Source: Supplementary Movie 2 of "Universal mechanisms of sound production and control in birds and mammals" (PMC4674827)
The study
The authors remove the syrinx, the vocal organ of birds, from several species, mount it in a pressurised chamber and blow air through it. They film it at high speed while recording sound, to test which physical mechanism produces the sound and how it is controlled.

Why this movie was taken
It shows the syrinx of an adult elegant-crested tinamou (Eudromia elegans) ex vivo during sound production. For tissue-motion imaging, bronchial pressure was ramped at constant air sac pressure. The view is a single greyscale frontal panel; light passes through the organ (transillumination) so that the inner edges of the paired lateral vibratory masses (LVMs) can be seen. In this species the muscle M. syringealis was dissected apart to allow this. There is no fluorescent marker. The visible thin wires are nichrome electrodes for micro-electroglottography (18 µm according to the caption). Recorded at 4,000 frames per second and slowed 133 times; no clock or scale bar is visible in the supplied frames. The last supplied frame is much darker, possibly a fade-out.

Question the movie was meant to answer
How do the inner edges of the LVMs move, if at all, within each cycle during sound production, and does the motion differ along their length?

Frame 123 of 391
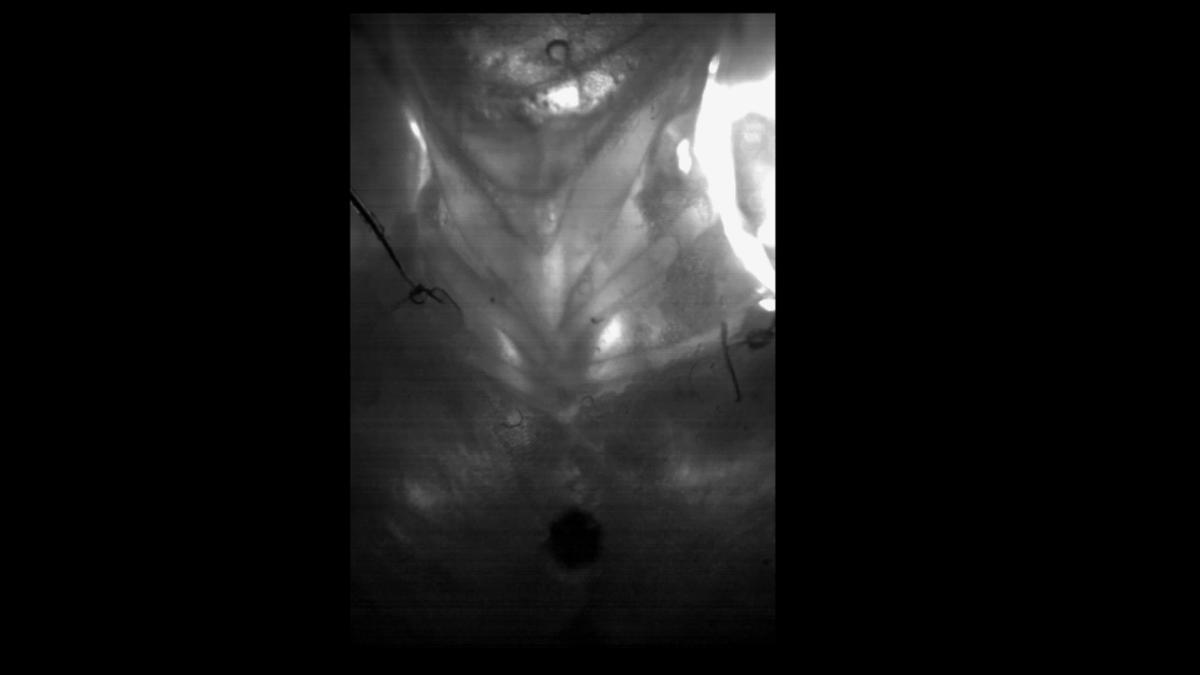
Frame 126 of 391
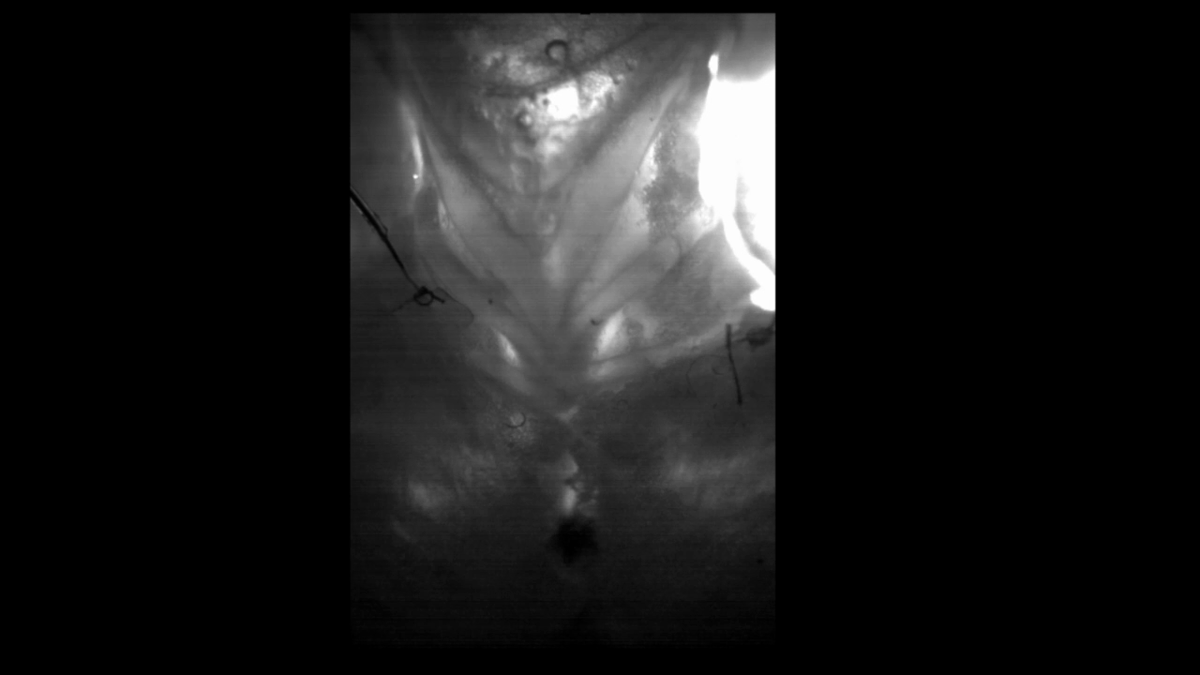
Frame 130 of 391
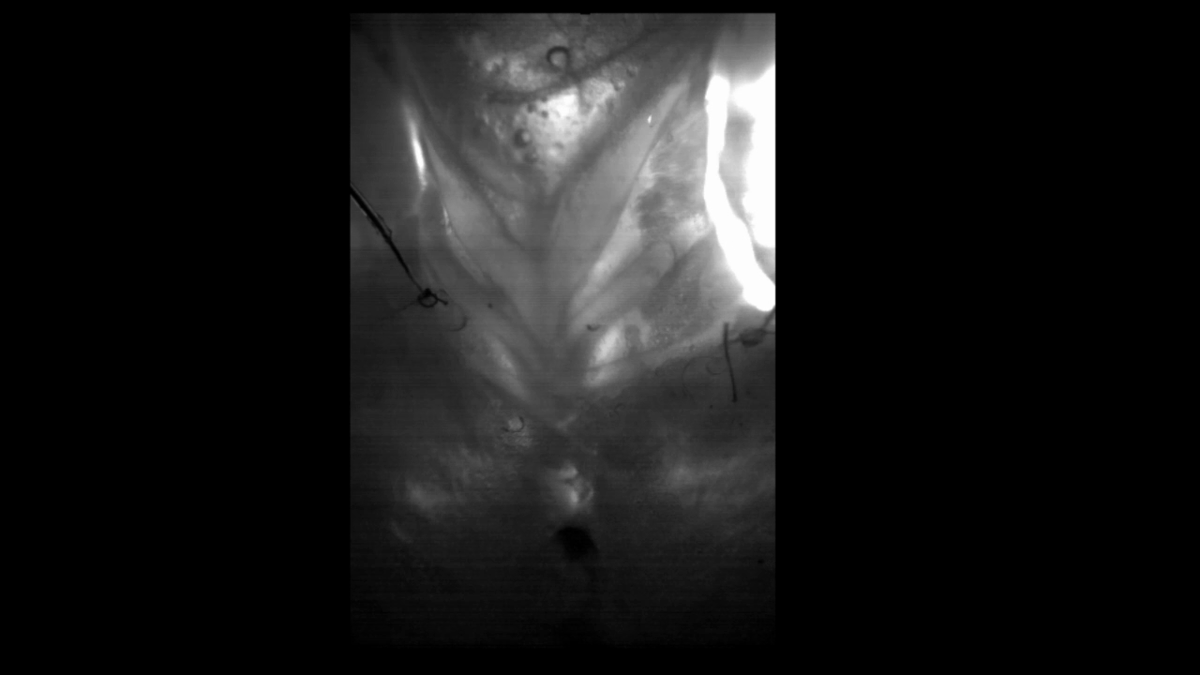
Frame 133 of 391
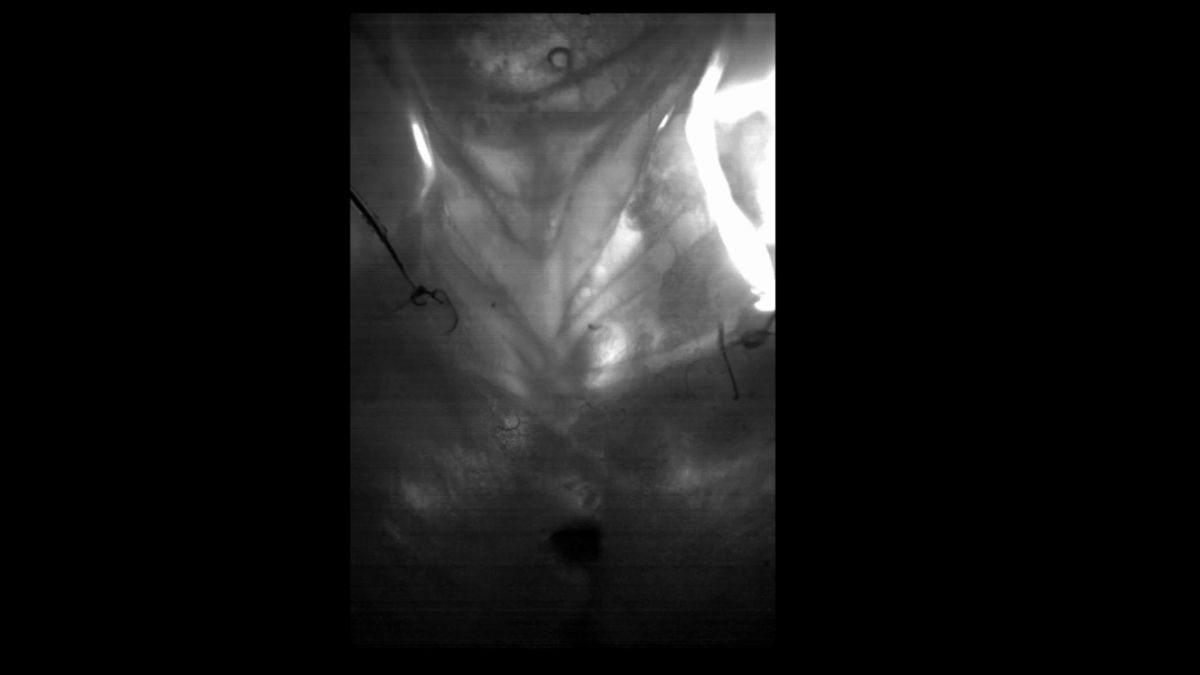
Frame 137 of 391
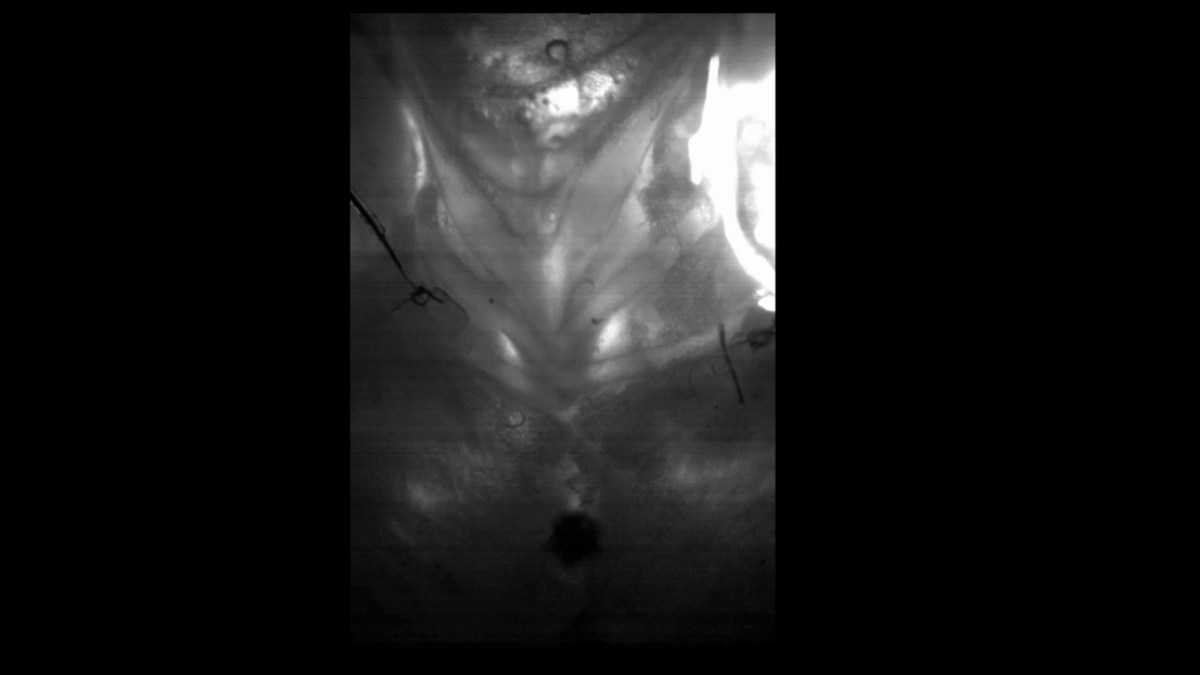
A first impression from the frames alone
Within the crotch, opening runs back toward the junction while closing sweeps away from it. Seen: in every cycle of the kymograph, bright streaks and the lower border of the lit window slope toward the junction during the open phase, whereas closing is a steep front running from the narrow end to the rim. The notes describe rim-first relighting and a seam, but not a repeated slow opening front moving opposite to the fast closing front. Inference: if the junction is the bronchial side, the opening of the crotch runs against the airflow while closing runs with it, so a single flow-directed mucosal wave does not describe the region. Candidates are a second tissue lip at another depth, a reflected wave at the rim, or superposed vibration modes.

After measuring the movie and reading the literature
Reversed valve opening not shown by returning light
In one filmed bird voice organ, light returns near the rim as if the valve opened backwards against the airflow, but the light comes back in separate patches rather than as one backward front, and deeper down it returns in the same direction as closing, so a backward opening is not shown.

A bird's syrinx works like a valve. In the tinamou two soft masses, the LVMs, meet at the midline and part about 300 times a second. The first reader saw that in the bright wedge at their tracheal end darkness runs steeply to the rim, whereas light returns along a shallow slope the other way, and suggested that opening runs against the airflow.

First, what is missing. The film gives brightness in one projection of one preparation. Gap width, depth, and the order of events within single columns in every cycle were not tested.

The slopes are real. In 16 of 16 cycles closing ran from junction to rim at about 35 pixels per frame, and brightening at y95-130 was delayed toward the junction at about 9, even after bobbing was removed. The trachea is up, so closing follows the airflow.

The step from returning light to one backward opening front is not supported. The bright streaks are droplets or texture moving at 2.4 pixels per frame, half of it bobbing. The rim strip lights first (0.32 of a cycle), the midline seam next (0.41-0.45), and a dark transverse band between them later (0.55). The seam at y160-172 precedes the band in 15 of 16 cycles, and frames show patches merging across it. Deeper down, light returns toward the rim in 16 of 16 cycles.

Some measurements oppose this. The rim strip precedes everything else in the window in 16 of 16 cycles. In the averaged cycle the band clears last in two columns, but in two others the light returns slightly later below it. A short, local backward opening beside the midline is therefore not excluded.

The likeliest account, inferred, is that the band is the cranial lip of the LVMs, pushed up at closure. It then drifts back about 10-13 pixels, with scatter, uncovering lit wall. The authors' closed-phase tracing follows this band. A mucus film could look the same.

Pigeon contours, traced by the authors, open with the flow in 3 of 3 cycles, with looser fits than closing. One dove movie shows a similar merging of lit patches, by eye.

The source paper reports a caudo-cranial wave at every frequency, and its tinamou glottovibrogram already contains a cranial contour that dips and returns, undiscussed. Human hemilarynges show the same wave direction. What is left as new is small: the order in which light returns around the band. The authors' contour traces, compared for opening and closing at each height, would decide.

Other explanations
1. A true local opening toward the junction, or a wave reflected at the rim: about 12%. For: y95-130 slope in 16/16; columns x=565 and 580 light later toward the junction; strip first in 16/16. Against: the midline seam precedes the band in 15/16; deeper light runs the other way in 16/16.
2. A mucus or liquid bridge that thins and breaks: about 12%. For: droplets nearby and a thin line at frames 231-233. Against: the authors' tracing follows the band at closure. It could coexist with a lip.
3. Superposed modes giving another phase at the margin: about 7%. For: a step in rise phase near y200. Against: closing crosses this height continuously. Not decomposed into modes.
4. Bobbing of the organ alone: about 4%. It explains about half of streak speed, but the y95-130 delay survives registration.
Saturation, fades and repeated frames are negligible.

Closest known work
Nearest: PMC4674827 (source paper, opened). Same movie and same flow-directed wave; Fig. 2d already contains the cranial dip. Left over: the brightening order at the midline and the dark band, which it does not discuss.
PMC11505270 (opened at passages): human hemilarynges with an inferior-to-superior wave; markers on tissue, another species; no reverse opening in the passages read.
PMC8374544 and PMC4785353: optical coherence imaging of vocal folds, abstracts only, not opened.
Six searches found no reversed opening in a syrinx; a limited, mostly laryngeal return.

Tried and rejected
Registration to the ring: reduces but does not remove the slope. Per-pixel phase maps were noisy in the window because of droplets. Right-edge tracing hit a geometric mask I imposed and is not used. Pigeon gap fits: closing and opening both toward the trachea in 6/6 fits (3 cycles, two thresholds), opening weaker (r -0.68 to -0.95). Dove border tracking used a threshold inside the tracheal window, so it does not measure the dark border and is not used.

